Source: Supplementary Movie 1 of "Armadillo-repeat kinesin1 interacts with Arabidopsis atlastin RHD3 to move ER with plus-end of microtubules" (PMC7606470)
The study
The authors study ARK1, an armadillo-repeat kinesin of Arabidopsis found in a genetic screen with mutants of the atlastin-like GTPase RHD3, and ask how microtubules and the endoplasmic reticulum are organised in root hairs, cells that elongate at their tip.

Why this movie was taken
It is part of the basic description of where ARK1 sits in a living root hair. Seedlings come from a cross of ren9-1 (an ark1 mutant) carrying ARK1 tagged with GFP under its own promoter (gARK1-GFP) with wild-type Col-0 carrying the microtubule marker mCherry-MAP4; offspring with wild-type-looking root hairs were imaged. No drug treatment is stated. Single merged panel, one root hair lying horizontally. Green is presumably gARK1-GFP and magenta mCherry-MAP4; the colours are not stated for this movie, and its identity rests mainly on file order and caption. 60 frames; frame interval, total time and scale are not given, and no clock or scale bar is visible in the two frames checked.

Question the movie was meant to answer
Where is ARK1 found relative to the microtubules in a growing root hair, and how do the two signals change over time?

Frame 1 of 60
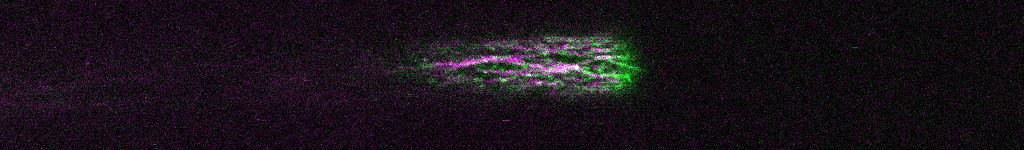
A root hair is a single epidermal cell that elongates only at its dome-shaped tip, where vesicles deliver membrane and wall material. Actin carries most of that traffic. Microtubules run mainly lengthwise and help keep growth straight, and each one alternates between growing and shrinking at its plus end. ARK1 is a kinesin with armadillo repeats. Earlier work in root hairs found it at growing plus ends and linked it to catastrophe, the switch to shrinkage, with hairs lacking it becoming wavy or branched. Here ARK1-GFP, expressed from its own promoter, is paired with mCherry-MAP4, which labels the microtubule lattice, to ask where the motor sits and how its position changes; I am assuming the presumed channel assignment.

At the start, the hair has a lengthwise microtubule array, with MAP4 marking several roughly parallel strands, the thickest probably bundles. ARK1 lies along many of these strands, overlapping MAP4, but becomes dominant toward the apex, where short ARK1 streaks and a diffuse haze extend beyond clear MAP4 signal. Apical plus ends would explain this, as would ARK1 binding thin microtubules that MAP4 labels weakly, or a cytoplasmic pool. The array's fading toward the base probably reflects the hair leaving focus. One frame cannot show growth or motor movement.

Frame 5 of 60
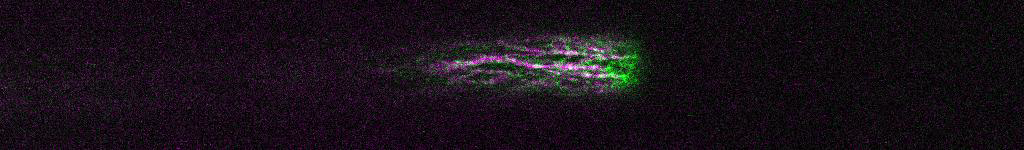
The hair keeps its main lengthwise bundle while the finer microtubules around it rearrange. The thickest MAP4 strand holds nearly the same bent course throughout, but where it was broad and broken partway to the apex it now reads as a narrower, more continuous line. Lateral drift or zippering of neighbouring microtubules could do this, as could a small focus shift. The thin flanking strands change from frame to frame too much to follow individually, so I cannot separate growth from shrinkage.

ARK1 stays concentrated at the apex even as its short streaks there change arrangement, ending as a more clustered patch. Persistent enrichment with changing detail suits a motor that repeatedly binds and leaves short-lived apical microtubule ends, though no single ARK1 spot can be tracked on a growing end here. Farther back, ARK1 still overlaps parts of the MAP4 strands in patches. The dome has not measurably advanced, so active elongation is not yet shown.

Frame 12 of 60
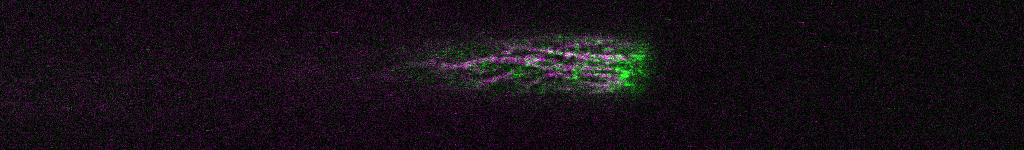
The hair now appears to be elongating slowly. Its dome edges forward by roughly a tenth of the hair's width, while the bend in the main MAP4 bundle farther back stays nearly in place, which favours tip growth over drift of the whole cell, though the shift is small.

ARK1 keeps its apical enrichment as the dome moves. Its brightest clusters keep rearranging just ahead of the strong MAP4 strands, and fainter ARK1 fills the space out to the dome edge. Along one flank, an ARK1-rich streak continues in line with a MAP4 strand toward the tip, then becomes patchy by the end. That suits ARK1 on the distal part of a microtubule, probably near its plus end, but loss of binding, shrinkage or a focus change could each break the streak.

Behind the apex, the single dominant bundle gives way to a forked array with a short oblique strand beneath it, so microtubules are probably separating or being replaced as others persist.

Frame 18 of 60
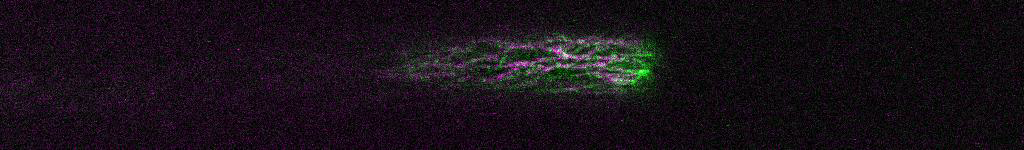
ARK1's brightest apical cluster moves tipward through most of the interval, by about a third of the hair's width, and gains on the dome, which itself advances by about a seventh. MAP4 strands behind the cluster also reach farther toward the apex, and by the end two of them slant together toward it. Several microtubules growing together with ARK1 at their plus ends would produce this, and it strengthens that reading, but the cluster changes shape as it goes and is probably a changing group of ends rather than one. A cytoplasmic ARK1 pool shifting forward remains possible, though it would less readily explain the advancing strands.

On the opposite flank, a thin ARK1 streak briefly runs from a MAP4 strand nearly to the dome edge, then breaks up. Shrinkage, ARK1 release or a focus change could end it.

Farther back, the dominant bundle breaks into a mesh of finer, crossing strands, while the array stays mainly lengthwise. ARK1 remains patchy there, so its enrichment is still apical.

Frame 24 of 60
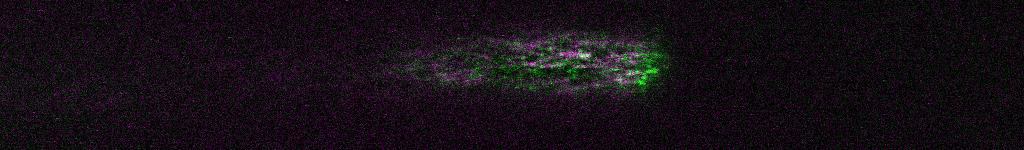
ARK1 keeps its place at the apex while the hair goes on elongating. The front of its central cluster moves tipward by about a tenth of the hair's width and the dome advances by a similar amount, so ARK1 tracks the growing tip rather than continuing to gain on it.

The ARK1 population also turns over within that zone. Early on, the cluster resolves into several separate streaks, one of them extending a MAP4 strand along the lower flank. These blur into an arc beneath the dome, and then a central streak and a flank cluster stand out again. Microtubule ends arriving and disappearing while ARK1 binds and releases would explain this, though streaks cannot be followed individually and catastrophes are not resolved.

Behind the apex, long MAP4 strands sharpen, cross and then appear shorter and fainter, through remodelling, focus change or bleaching. A bright patch where both markers coincide appears late in the shank, perhaps at a microtubule crossing or bundle, so ARK1 is not confined to the tip.

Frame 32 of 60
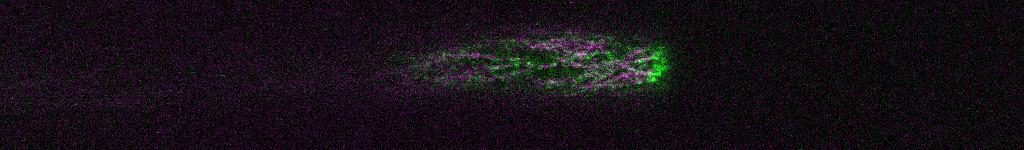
ARK1 gathers from separate apical streaks into a nearly continuous cap just beneath the dome. Midway, several streaks sit side by side, the clearest continuing a MAP4 strand. By the end they have merged into a band across most of the apex, with MAP4 strands stopping at its rear edge. The lower-flank cluster shows how this could arise: it moves tipward step by step, by perhaps a fifth of the hair's width, while a MAP4 strand stays in line behind it. The dome advances less. This strengthens the reading of microtubules growing into the apex with ARK1 at their plus ends, although the cluster probably contains several ends and a soluble ARK1 pool could fill the band between them.

Behind the cap, oblique MAP4 strands cross and converge on it, so the subapical array is still being remodelled. The bright shank patch where both markers coincided keeps its place throughout, with MAP4 strong and ARK1 on it waxing and waning. That fits a lasting crossing or bundle that ARK1 repeatedly visits rather than a fixed ARK1 site. Catastrophes remain unresolved.

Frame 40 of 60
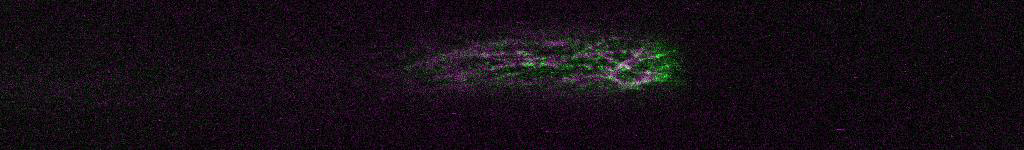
ARK1's apical cap proves short-lived. Within a few frames it loosens into separate streaks and a weaker haze, while the dome advances by roughly a seventh of the hair's width, the same pace as before. ARK1 stays enriched at the moving apex, and MAP4 strands now enter the region the cap had occupied. Microtubules extending forward as their ends fall out of step would explain this, as would ARK1 release or catastrophe at some ends. Bleaching alone fits poorly, because a lower-flank streak brightens after the cap has faded.

That streak is the clearest case here: MAP4 and ARK1 overlap along its rear, and ARK1 dominates its tipward part before it dims, consistent with ARK1 enrichment toward a plus end. In the shank, a lengthwise MAP4 strand likewise carries bright ARK1 near its tipward end.

Just behind the apex, a long oblique MAP4 strand crosses the hair, then gives way to a bright junction with a forked, open arrangement around it. Crossing or bundling microtubules probably form this junction, which is still present at the end. Catastrophe events remain unresolved.

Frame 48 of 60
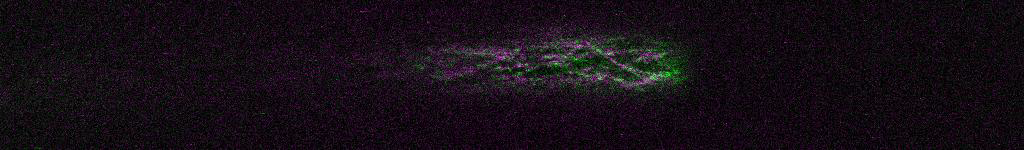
Growing microtubules show most clearly here in the shank, where an ARK1 patch travels tipward at the front of lengthwise MAP4 strands. In about six frames it covers roughly half the hair's width, several times the dome's pace, with MAP4 generally stronger behind it than ahead; then it fades. Plus ends growing toward the tip with ARK1 on them would produce this. Two neighbouring strands carry the patch, so it is probably more than one end, and a bundle sliding tipward could look similar.

Just behind the apex, microtubules resolve from a crossing into one long oblique strand. The MAP4 junction stays bright and in place for about half the interval. One arm then fades while the other becomes a nearly straight line from one flank to the other. Loss of the crossing microtubule, or its joining a neighbour, could do this.

Apical ARK1 first spreads into a haze beneath the dome, clusters briefly on the upper flank, then concentrates on the lower flank, in line with the oblique strand and beyond clear MAP4 signal. ARK1 loading onto plus ends arriving there would explain this, though a local soluble pool remains possible. The dome advances by about a seventh of the hair's width meanwhile, so elongation continues as ARK1 switches flanks.

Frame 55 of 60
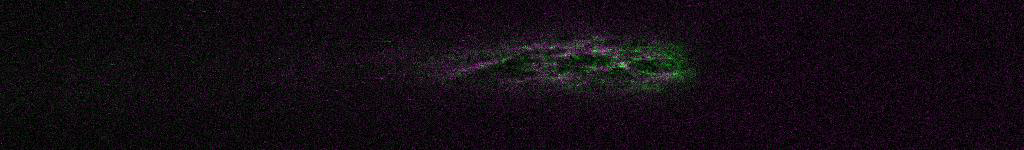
ARK1's lower-flank cluster dims by about a third but stays the brightest part of the apex as the subapical microtubules reorganise. At first the oblique MAP4 strand bends along that flank toward a sharp ARK1 streak. Within about three frames the strand fragments and the streak dulls, but a narrow streak then sharpens again on the same flank, in line with MAP4 and reaching close to the dome edge, before ARK1 spreads into a broader, weaker haze. Microtubule ends shortening and others growing in along the same flank would explain this, but no retreating end is visible, and focus change or bleaching could contribute. The dome advances by roughly an eighth of the hair's width, so elongation continues as the cluster weakens.

Late in the interval, a small patch where MAP4 and ARK1 coincide forms behind the apex, near where the earlier junction lay, and holds nearly the same place, probably a new crossing or overlap. Farther back, a slanting MAP4 strand sharpens and persists. ARK1 follows it as a faint line, clearest at the end and in about the proportion seen along other shank strands. ARK1 therefore also binds the lattice weakly, or lines a bundle containing many ends; microtubule polarity there is unresolved.

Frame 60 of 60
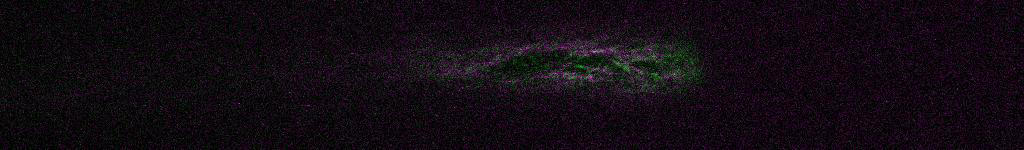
The microtubule array opens further behind the apex, with MAP4 following the two flanks around a MAP4-poor core: the centre drops from about half the flank signal to about a fifth. Lateral microtubule rearrangement could do this, but so could the focal plane moving from the near cortex to mid-cell, where a cortical array appears only at the flanks. Faint, even ARK1 signal remains in that core, weaker than at the flanks, which fits a soluble pool, though autofluorescence or out-of-focus light could contribute. The patch where both markers coincided disperses within about a frame, and an oblique strand then emerges beside its former site, carrying both markers. It is sharpest midway and weaker by the end. Crossing microtubules resolving into one strand would explain this, as would a strand entering focus. The slanting rear strand also fades late.

ARK1 briefly forms an apical cluster, then returns to a haze beneath the dome, which keeps its pace and advances by about an eighth of the hair's width. Across the movie, ARK1 stays enriched at the growing apex while its streaks and clusters turn over, often beyond MAP4 strands. Together with the ARK1 front that led MAP4 strands tipward in the shank, that supports repeated binding near growing plus ends, but catastrophes were never resolved.

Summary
The root hair elongates at its dome at a nearly steady pace, about one hair width over 60 frames, while its mainly lengthwise microtubule array is continually rebuilt behind the tip. Without a frame interval, no rate in real time can be given. Channel identities are presumed, though they agree with the paper's 3D view of the same markers.

At frame 1, MAP4 marks lengthwise strands, and ARK1 overlaps many of them but dominates at the apex. By frame 12, ARK1 forms clusters ahead of the strong MAP4 strands, and by frame 18 the brightest has gained on the dome. Separate streaks merge into a cap by frame 32, with MAP4 strands ending at its rear. The cap loosens by frame 40. Between frames 40 and 46, an ARK1 patch travels tipward at the front of MAP4 strands in the shank. By frame 48, apical ARK1 has regrouped on one flank, in line with a long oblique microtubule strand; the strand has fragmented by frame 55 and the cluster has weakened. At frame 60, MAP4 follows the flanks and ARK1 is an apical haze.

ARK1 probably binds and leaves growing plus ends repeatedly. Other work describes ARK1 as destabilizing microtubules and promoting catastrophe (cited in PMC9845754), which this movie does not resolve.

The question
The movie answers most of this. It shows clearly that ARK1 is enriched at the growing apex, often beyond visible MAP4 strands, with patchier overlap along strands in the shank (frames 1, 12 and 32). The enrichment persists as the dome advances, while individual streaks and clusters turn over, weakening to a haze by the end.

Plus-end binding is supported by ARK1 streaks continuing MAP4 strands tipward (frames 12, 40 and 48) and by movement. Throughout, the changing fine detail of both markers in the shank shifts tipward by about 6% of the hair's width per frame, three to four times the dome's pace, with no comparable rootward movement. The ARK1 patch of frames 40 to 46 moves this way with MAP4 mostly stronger behind it than ahead. Most growing ends therefore probably point toward the tip. It is not proven: the patch probably holds several ends, sliding bundles could also move tipward, and a soluble ARK1 pool or weakly labelled microtubules could contribute. Bleaching and focus changes limit comparison of late intensities.

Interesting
First, the dome keeps its pace while ARK1's compact cap loosens (frames 32 to 40) and while ARK1 switches flanks (frames 46 to 48), so elongation may not need a concentrated cap. I am moderately sure, from one hair. Tracking tip speed against apical ARK1 in many hairs, with a time lag allowed, would test this.

Second, microtubule ends in the shank seem to advance several times faster than the tip, so growing ends should keep overtaking the dome, and something must stop or remove them there. ARK1, most concentrated exactly where they arrive, is a candidate. My confidence is moderate for the speed difference and low for ARK1's role, since no shrinkage was resolved. Faster imaging with an EB1 plus-end marker in hairs with and without ARK1 could test it.

Third, a spindle-shaped, MAP4-poor core with faint, even ARK1-channel signal becomes conspicuous behind the apex late on (frames 57 to 60), after the centre of the shank has been losing MAP4 relative to the flanks since about frame 25. A gradual focus change from cortex to mid-cell is the simplest explanation; the core itself could be cytoplasm, vacuole or a nucleus. I am unsure which. Z-stacks with nuclear and vacuolar markers, plus hairs without GFP, would separate these.

